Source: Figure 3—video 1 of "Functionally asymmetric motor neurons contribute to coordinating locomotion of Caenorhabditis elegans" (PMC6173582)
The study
The authors use optogenetics, behavioural analysis and calcium imaging to ask what the AS motor neurons, a class of cholinergic ventral nerve cord neurons, do in the locomotion of the nematode Caenorhabditis elegans.

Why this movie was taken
It tests whether AS neurons are needed for normal crawling. PH-miniSOG, a membrane-targeted protein that generates singlet oxygen under blue light, is expressed in AS neurons; 150 s of 470 nm light on body segments 3–10 of 11 is used to ablate them. Animals are filmed 2 h later, without blue light, crawling freely on an agar plate under a tracking microscope. Greyscale transmitted-light images show the worm as a dark body; no fluorescence is shown. Labels in the frames mark two parts: first 'no PH-miniSOG ablation', later 'after PH-miniSOG ablation'. The paper's controls were wild-type worms given the same light; that the first part shows one is likely but not stated. Playback is stated as 3x speed (75 frames/s), implying about 25 frames/s recorded. No clock or scale bar.

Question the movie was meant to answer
Does ablating AS motor neurons change how the worm crawls, in speed, body bending or the body wave, and if so how?

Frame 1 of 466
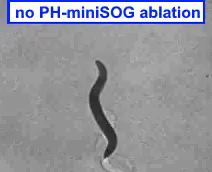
This intact-AS worm appears to be crawling forward on a coordinated body wave. *C. elegans* lies on its side on agar, so the bends in view are dorsal and ventral, made by body-wall muscle shortening on one side while the other relaxes. From other work, cholinergic A and B motor neurons drive backward and forward crawling respectively, each with dorsal and ventral members, while GABAergic D neurons relax the muscle opposite a contraction. The AS neurons are cholinergic too, but excite dorsal muscle only and have no ventral twin; they also contact VD neurons, which inhibit ventral muscle. Killing them with singlet oxygen could therefore weaken dorsal bends, upset dorsoventral balance, or break up the wave travelling along the body.

Here the bends alternate smoothly from the slender, paler front end to the tail, with similar depth on both sides, as expected when dorsal and ventral muscles take turns. The groove in the agar leaves the tail and curves like the body, suggesting that each segment follows the one ahead with little slipping, and that the upper end is the head. Which side is dorsal cannot be told, and one posture gives neither speed nor wave frequency; those need later frames.

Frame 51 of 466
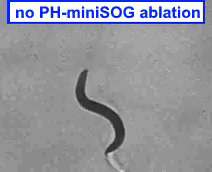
The worm is crawling forward, now confirmed by bends that start behind the head and travel to the tail, but it first almost stops. From about frame 9 to frame 25, roughly 0.7 s if every recorded frame is shown, the posterior bends freeze and the body hardly advances over the agar while the head curls slowly to one side. Muscle tone therefore holds the posture while the travelling rhythm is suspended; the cause of the pause is not visible.

The wave then restarts. The front third bends almost at right angles to the midbody, the head swings back to start the opposite bend, and the neck bend runs to beyond two-thirds of body length in about 0.9 s without breaking up. Marks in the agar slip from beside the posterior body toward the tail, so the wave is producing thrust.

In other work, B neurons pass each bend back partly by sensing the bend of the segment ahead (PMC5780042). With AS neurons intact, they probably add dorsal excitation and ventral relaxation as each segment's turn comes. The deep head swing may include steering, so it is a poor measure of normal body-bend depth.

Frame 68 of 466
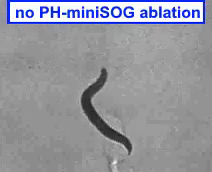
The intact-AS worm carries one bend off at the tail while starting the next at the head, the overlap that makes forward crawling continuous. The head curls deeply to one side, then uncurls in about half the time the curl took to build, and the tip begins bending the other way. The neck bend has moved back toward the anterior midbody, the midbody straightens and takes up the same curvature, and the older, opposite bend shrinks to a hook at the tail. This takes about 0.7 s if every recorded frame is shown.

The quick head reversal is probably driven by head motor neurons such as SMD and RMD. The ventral-cord AS and B cells would act on the midbody switch, as muscle on one side relaxes and the other shortens.

A rim in the agar beside the midbody suggests that it has cut inside its earlier track, so the first note's "little slipping" was too strong.

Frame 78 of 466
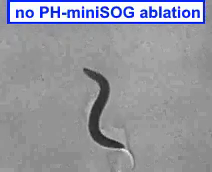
The intact-AS worm completes the handover: the old tail bend is gone, and two opposite bends remain, a new one at the neck and the older one now in the posterior body. The head swings across mostly in the first half of the interval; then the head itself straightens while its curve settles into the neck. The older bend travels from about one-third to two-thirds of body length in roughly 0.4 s, if every recorded frame is shown, and stays deep.

For this, muscle must contract on opposite sides at neck and posterior. AS neurons would be expected to excite whichever bend is dorsal, with B neurons serving both and D neurons relaxing the opposing muscle.

The tail slides forward out of its hook, leaving that shape in the agar, so it follows its groove. The midbody instead moves sideways off its old rim, and the bend travels backward relative to the agar marks: thrust comes with some slip, mainly farther forward.

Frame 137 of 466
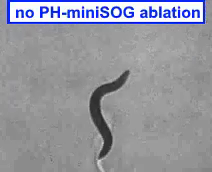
The intact-AS worm runs through nearly two full wave cycles, a baseline for comparison with the ablated animal. The same neck bend recurs after about 30 frames, or 1.2 s if every recorded frame is shown; the next cycle, which includes an extra-deep head curl, takes about 1.5 s. A bend travels from neck to posterior body in roughly 0.8 s, close to the transit seen after the early pause, so the wave keeps a fairly steady speed whenever the worm is moving. Each cycle carries the body forward by about four-tenths of its length.

In the first cycle both sides bend to similar depth, suggesting balanced dorsal and ventral drive. Then the head curls almost at right angles, probably to steer, and partly uncurls; the anterior midbody takes over a bend clearly deeper than its counterpart one cycle earlier. Depth set at the head is thus passed backward, consistent with stretch sensing by B neurons, though a descending command could do the same. AS neurons probably help the dorsal muscle follow, but this part cannot show that. A fresh track trails behind the tail, so the worm keeps advancing.

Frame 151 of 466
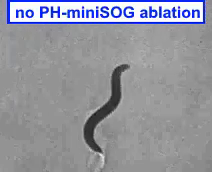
The intact-AS worm advances by half a wave cycle, so opposite muscle takes up the contraction along most of the body and the posture becomes roughly the mirror image of the earlier one. The deep anterior-midbody bend travels back about a third of body length, staying close to a right angle, while the old tail bend straightens out. This takes 14 frames, 0.56 s if every recorded frame is shown, which fits the 1.2 s cycle.

The opposite bend forms at the neck as the head swings across, then loosens as it reaches the anterior midbody, ending clearly shallower than the bend behind it. The head tip meanwhile flicks back to start the next bend. Head-set depth is therefore not always passed on unchanged; proprioceptive drive is probably adjusted locally or overridden by steering.

Such uneven bending with AS neurons intact means one lopsided cycle after ablation would not by itself reveal lost dorsal drive; the asymmetry would have to persist.

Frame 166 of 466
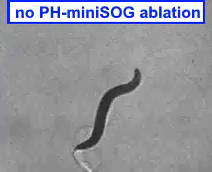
The intact-AS worm advances another half-cycle, and its latest bends are far more even. Contraction again switches to the opposite muscle along most of the body, in 15 frames (0.6 s if every recorded frame is shown), so the rhythm holds near 1.2 s. The head first curls until it lies almost square to the midbody. Its tip then reverses in the last third of the interval, while the bend left behind opens as it enters the anterior midbody. That bend is clearly shallower than the same-side bend one cycle earlier, and close in depth to the opposite bend now near the tail.

The earlier lopsidedness therefore did not persist, as expected if it came from steering rather than unequal dorsal and ventral drive. The opposite bend kept roughly its depth from the anterior midbody to the posterior, suggesting that ventral-cord neurons, probably including AS, renew the drive segment by segment. The tail turns through the existing groove, but a rim beside the posterior body shows continued slip.

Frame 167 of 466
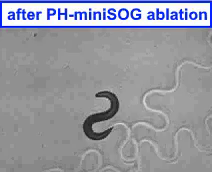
The movie now cuts to a different worm, whose AS neurons were targeted for ablation; this is not a change within one animal. Its muscles still make two opposite bends, so dorsal contraction is not abolished, presumably because DB neurons (the dorsal B cells) still excite dorsal muscle. Both bends are far deeper than most in the intact worm: the front half hooks right round and the posterior body folds into a U, with neither side clearly weaker.

One possibility is that without AS input to VD neurons, ventral muscle relaxes poorly during dorsal bends; another is that bends grow unchecked when segments hand over late. Neither readily explains deepening on both sides, and a sharp turn could also give this posture.

The fresh groove joins the tapered tail, suggesting recent forward crawling. Nearby tracks meander deeply and loop, which would fit persistently exaggerated bending if this worm made them after ablation. Speed and wave travel need later frames.

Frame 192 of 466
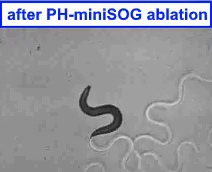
The worm with AS neurons targeted is crawling forward, and its body wave is intact but slow. The front hook travels from the anterior body to behind the middle without breaking up, the old U runs off at the tail, and the head swings across, mostly early on, to start an opposite bend at the neck. This roughly half-cycle takes 25 frames, or 1.0 s if every recorded frame is shown, against about 0.6–0.8 s in the intact worm once it was past its early pause. B neurons and head circuits presumably still propagate the wave. The dorsal–ventral switch may take longer in each segment; in other work, GABAergic inhibition, which AS neurons help to drive through VD neurons, is needed to sustain fast dorsoventral alternation (PMC7986531).

The travelling bend stays deep, and the groove keeps the tail's U, so the sharp-turn explanation weakens; the new neck bend already turns through at least a right angle. The deep bend stays almost fixed relative to the nearby tracks while the body slides through it. Slip is therefore low, and the slow progress probably reflects slow wave passage rather than lost grip.

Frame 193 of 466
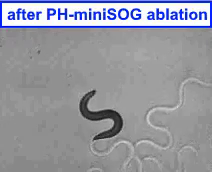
The worm with AS neurons targeted deepens its new neck bend, as muscle on the inner side keeps shortening and the head curls further inward. Relative to the agar tracks, the head tip moves sideways by about half a body width. The step probably bundles movement from several recorded frames, because the agar jumps just as abruptly, so it says nothing about how fast the head muscles act. What it does show is that the neck bend is becoming as deep as the opposite bend behind it, adding to the evidence for deep bending on both sides. Head circuits such as SMD and RMD, rather than ventral-cord AS cells, probably drive this swing.

Behind the neck, the large posterior bend keeps its depth and stays almost fixed against the tracks, while the tail tip slides a little forward out of its groove, again suggesting little slip. One step is too short to measure wave speed or show whether the neck bend will travel back unchanged.

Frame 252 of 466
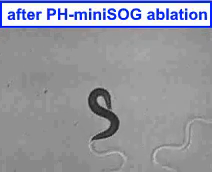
The worm with AS neurons targeted completes one full forward wave cycle at about half the intact pace. The posterior body returns to nearly the same phase after 59 frames, 2.4 s if every recorded frame is shown, against about 1.1–1.5 s in the intact worm at full pace. The neck bend left open in the last note deepens into a U, reaches the posterior body with its depth unchanged and then runs off at the tail, whereas the intact worm's bends usually grew shallower toward the rear. B neurons probably still pass the bend from segment to segment, with each dorsal–ventral switch taking longer.

The tail follows its groove and the body advances by nearly half its length, about as far per cycle, for its size, as the intact worm. In this cycle, therefore, the slow rhythm accounts for the low speed, and deep bending has not yet shortened the stride, probably because slip is low. The opposite bend is only slightly shallower than the U, too small a difference to indicate dorsoventral imbalance.

The head finally curls until the nose almost meets the flank. No reversal precedes this, so it may be a steep steering turn; head circuits lay outside the lit segments, making it weak evidence for AS loss.

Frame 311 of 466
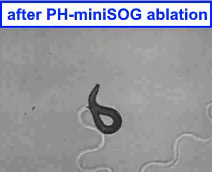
The worm with AS neurons targeted now bends so deeply on both sides that it twice crosses its own body while crawling forward. The head passes over the midbody to close one loop, swings back, and then makes an opposite loop as the first runs off toward the tail. In wild-type worms, deep self-crossing coils are biased to the ventral side (PMC5030097), so this alternation weakens the last note's steering-turn reading and points to exaggerated bending of both muscle groups.

Equivalent postures of opposite sign, with the tail reaching the body's crossing point, recur after 39 frames (1.6 s if every recorded frame is shown), against about 0.6–0.8 s in the intact worm at full pace. The wave still travels, so B neurons probably relay it; my guess is that losing AS excitation and its timing of VD inhibition delays the switch that ends each bend.

The tail follows its looping groove for much of a body length, but the worm gains only about a fifth of one. Grip remains good; now that the loops close, excessive bending wastes the travel.

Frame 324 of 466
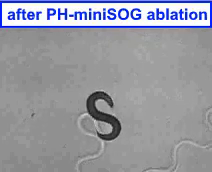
The worm with AS neurons targeted opens its self-crossing loop by sliding its tail out, not by relaxing the bend. The posterior U keeps its depth and stays nearly fixed against the agar tracks, while the tail follows its groove by about a fifth of body length in 13 frames (0.5 s if every recorded frame is shown). Each posterior segment therefore takes up the curve as it arrives. B neurons responding to the bend ahead could produce this, although the groove itself may also guide the body passively.

Meanwhile muscle on the opposite side shortens behind the head, curling the front into another U that this time stops short of touching the body. The head travels about as far along its path as the tail, so slip is again low. Its advance is spent rounding the new curve, supporting the earlier view that excessive bending wastes travel. This short interval does not test whether the dorsal–ventral switch is delayed.

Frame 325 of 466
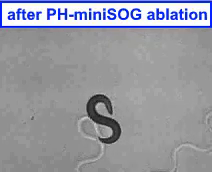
The worm with AS neurons targeted keeps tightening its front U as it crawls forward, so the curl that the last note described as stopping short was still closing. Measured against the agar tracks, the nose moves nearly half a body width toward the midbody and turns to point more directly at it. The outer edge of the U hardly shifts, so the head is lengthening the curve by advancing as well as bending inward. Muscle on the inner side is probably still contracting there, driven by head and neck motor neurons, with no sign yet of a switch to the opposite side.

The posterior U stays fixed against the tracks while the tail tip slides forward along its groove by roughly a third of a body width, again with little slip. One frame cannot time the dorsal–ventral switch, and uneven frame sampling could exaggerate the speed of this step.

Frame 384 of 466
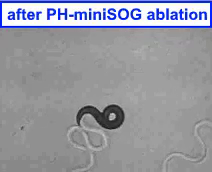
The worm with AS neurons targeted switches its head bend quickly but then holds the new bend so long that the front coils into a closed ring. Within 10 frames (0.4 s if every recorded frame is shown) the head swings out of the old U, its nose only brushing the flank, and curls the other way, consistent with spared head neurons such as SMD and RMD. The curl then tightens for about 1 s until the head meets the body. The ring persists for another second, to the end, with no visible opposite bend, although the overlap may hide the nose. This supports delayed termination of bends more than a sluggish head switch, possibly from lost AS input to VD neurons.

The older U runs back through the posterior body while the tail follows its groove, so the wave still passes. The tail's advance slows sharply soon after the ring closes, perhaps because the worm is pressing against itself. The emptied groove shows two opposite loops, confirming deep bends on both sides, but the U before this ring never crossed the body, leaving some asymmetry possible.

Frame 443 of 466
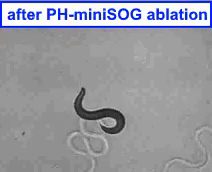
The worm with AS neurons targeted finally ends its coil and switches to the opposite neck bend, resuming forward crawling without backing out. The front stays ringed for about 29 more frames (1.2 s if every recorded frame is shown), about a whole intact wave cycle. Early on the nose pokes out beyond the body, so the head had crossed it and continued curling. The nose then sweeps back along the far side of the body and emerges pointing toward the tail, so the head begins to reverse while the ring still looks closed. The ring opens and the head crosses the tail, bending the other way by the end.

The tail nearly halts just before the ring opens and then moves along its groove more than twice as fast as during the hold, supporting the idea that self-contact, or a stalled wave, held it back. The ring's bend survives as a deep posterior U, so propagation, probably by B neurons, continues. The long hold again fits delayed bend termination, but wild-type worms also make spontaneous omega turns and deeper 'delta' turns that cross the body (PMC5030097), an alternative for this cycle. The new bend is shallower so far, leaving dorsoventral imbalance unresolved.

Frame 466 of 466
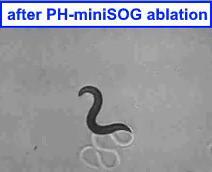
The worm with AS neurons targeted crawls out of its deep turn with a shallower, quicker bend, so its excessive bending and delayed switching are not constant. The neck bend stays near a right angle as the body passes through it and becomes the midbody bend, fixed against the agar tracks. The old posterior U runs off at the tail, which follows its groove by nearly a third of body length in 23 frames (0.9 s if every recorded frame is shown).

The head tip reverses within the first half of the interval, briefly straightens, then hooks toward the side of the earlier ring. Delayed bend termination therefore needs qualifying: it appears intermittent, perhaps because B and head neurons sometimes suffice. The shallower bend suits weak drive on one side, but earlier opposite loops argue against a fixed imbalance.

Overall, the targeted worm keeps a propagating wave but is slower, bends deeper and progresses poorly. This supports a role for AS neurons in normal crawling, though two animals cannot establish it or the mechanism.

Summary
*C. elegans* crawls by alternating dorsal and ventral muscle contractions that start near the head and pass tailward, pushing against the agar. From other work, head circuits help start bends, B neurons relay them in forward crawling, and D neurons relax opposing muscle; AS neurons excite dorsal muscle and drive VD neurons (PMC7986531). Times assume 25 recorded frames/s with every frame shown.

The intact-AS worm (frames 1–166, about 0–6.6 s) almost stopped at about frames 9–25, restarted slowly, and from about frame 68 crawled forward with a wave cycle of 1.1–1.5 s at about a third of a body length per second. Its bends were mostly moderate, usually grew shallower toward the rear, and included a brief deep one that evened out within a cycle.

A different worm, with AS neurons targeted (frames 167–466, about 6.7–18.6 s), also passed bends from neck to tail, but one cycle took about 2.4 s and bends were about twice as deep. It first advanced about a fifth of a body length per second, then crossed its own body on both sides by frame 311 (12.4 s), and by frame 384 (15.3 s) had coiled into a ring that persisted for about another 1.2 s, gaining little ground. It then crawled out with a shallower, quicker bend.

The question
Partly answered. The AS-targeted worm bends more deeply, cycles more slowly and gains less ground, while its body wave still travels head to tail. Frames 78–166 set the intact rhythm; frames 193–252 show the slower cycle, 252–311 the self-crossing loops and poor progress, and 384–443 the prolonged coil. In frames 193–252 each cycle still carried the worm nearly half its length, as far for its size as the intact worm, so slowness came from the rhythm; only once loops closed did bending itself cost progress. Frame 466 shows that the defect varies, and the intact worm's early pause shows that its pace varies too. Two further intact-AS worms, filmed before silencing in other movies of this paper, had cycles of about 0.8–1.2 s and bends no deeper than this intact worm's, so the targeted worm stands out. AS neurons therefore seem to limit bend depth and support speed rather than being essential for propagation, provided ablation was complete, which is not shown. Two animals, possibly of different genotype, without scale bar or visible dorsal side, cannot establish cause, effect size, dorsoventral bias or mechanism.

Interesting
1. Both sides form closed loops, although AS neurons excite only dorsal muscle. In other work, losing inhibition prevents fast dorsoventral alternation (PMC7986531), so weaker VD drive could explain the slow rhythm; but removing GABAergic neurons is reported there to reduce, not deepen, bending. Deep bends need another cause, perhaps compensation by B neurons or late switching. The loops are clear; the cause is a guess. Imaging calcium in dorsal and ventral muscle after ablation, with the vulva marking ventral, would test this.

2. The head and neck curl excessively, although the head lay outside the lit segments. Feedback from the slowed body might delay the head rhythm, or this could be stray light or spontaneous omega or delta turns, which wild-type worms also make (PMC5030097), though those are biased to one side. Confidence is low. Ablating only posterior AS neurons and measuring head bends would help separate these.

3. The AS-targeted worm slips little: its tail follows the looped groove, while the intact worm's midbody left its track. Good grip may be why its stride per cycle was normal until the loops closed. Confidence is moderate for low slip, low for its cause. Comparing path length, slip and net advance on agars of different stiffness would test it.

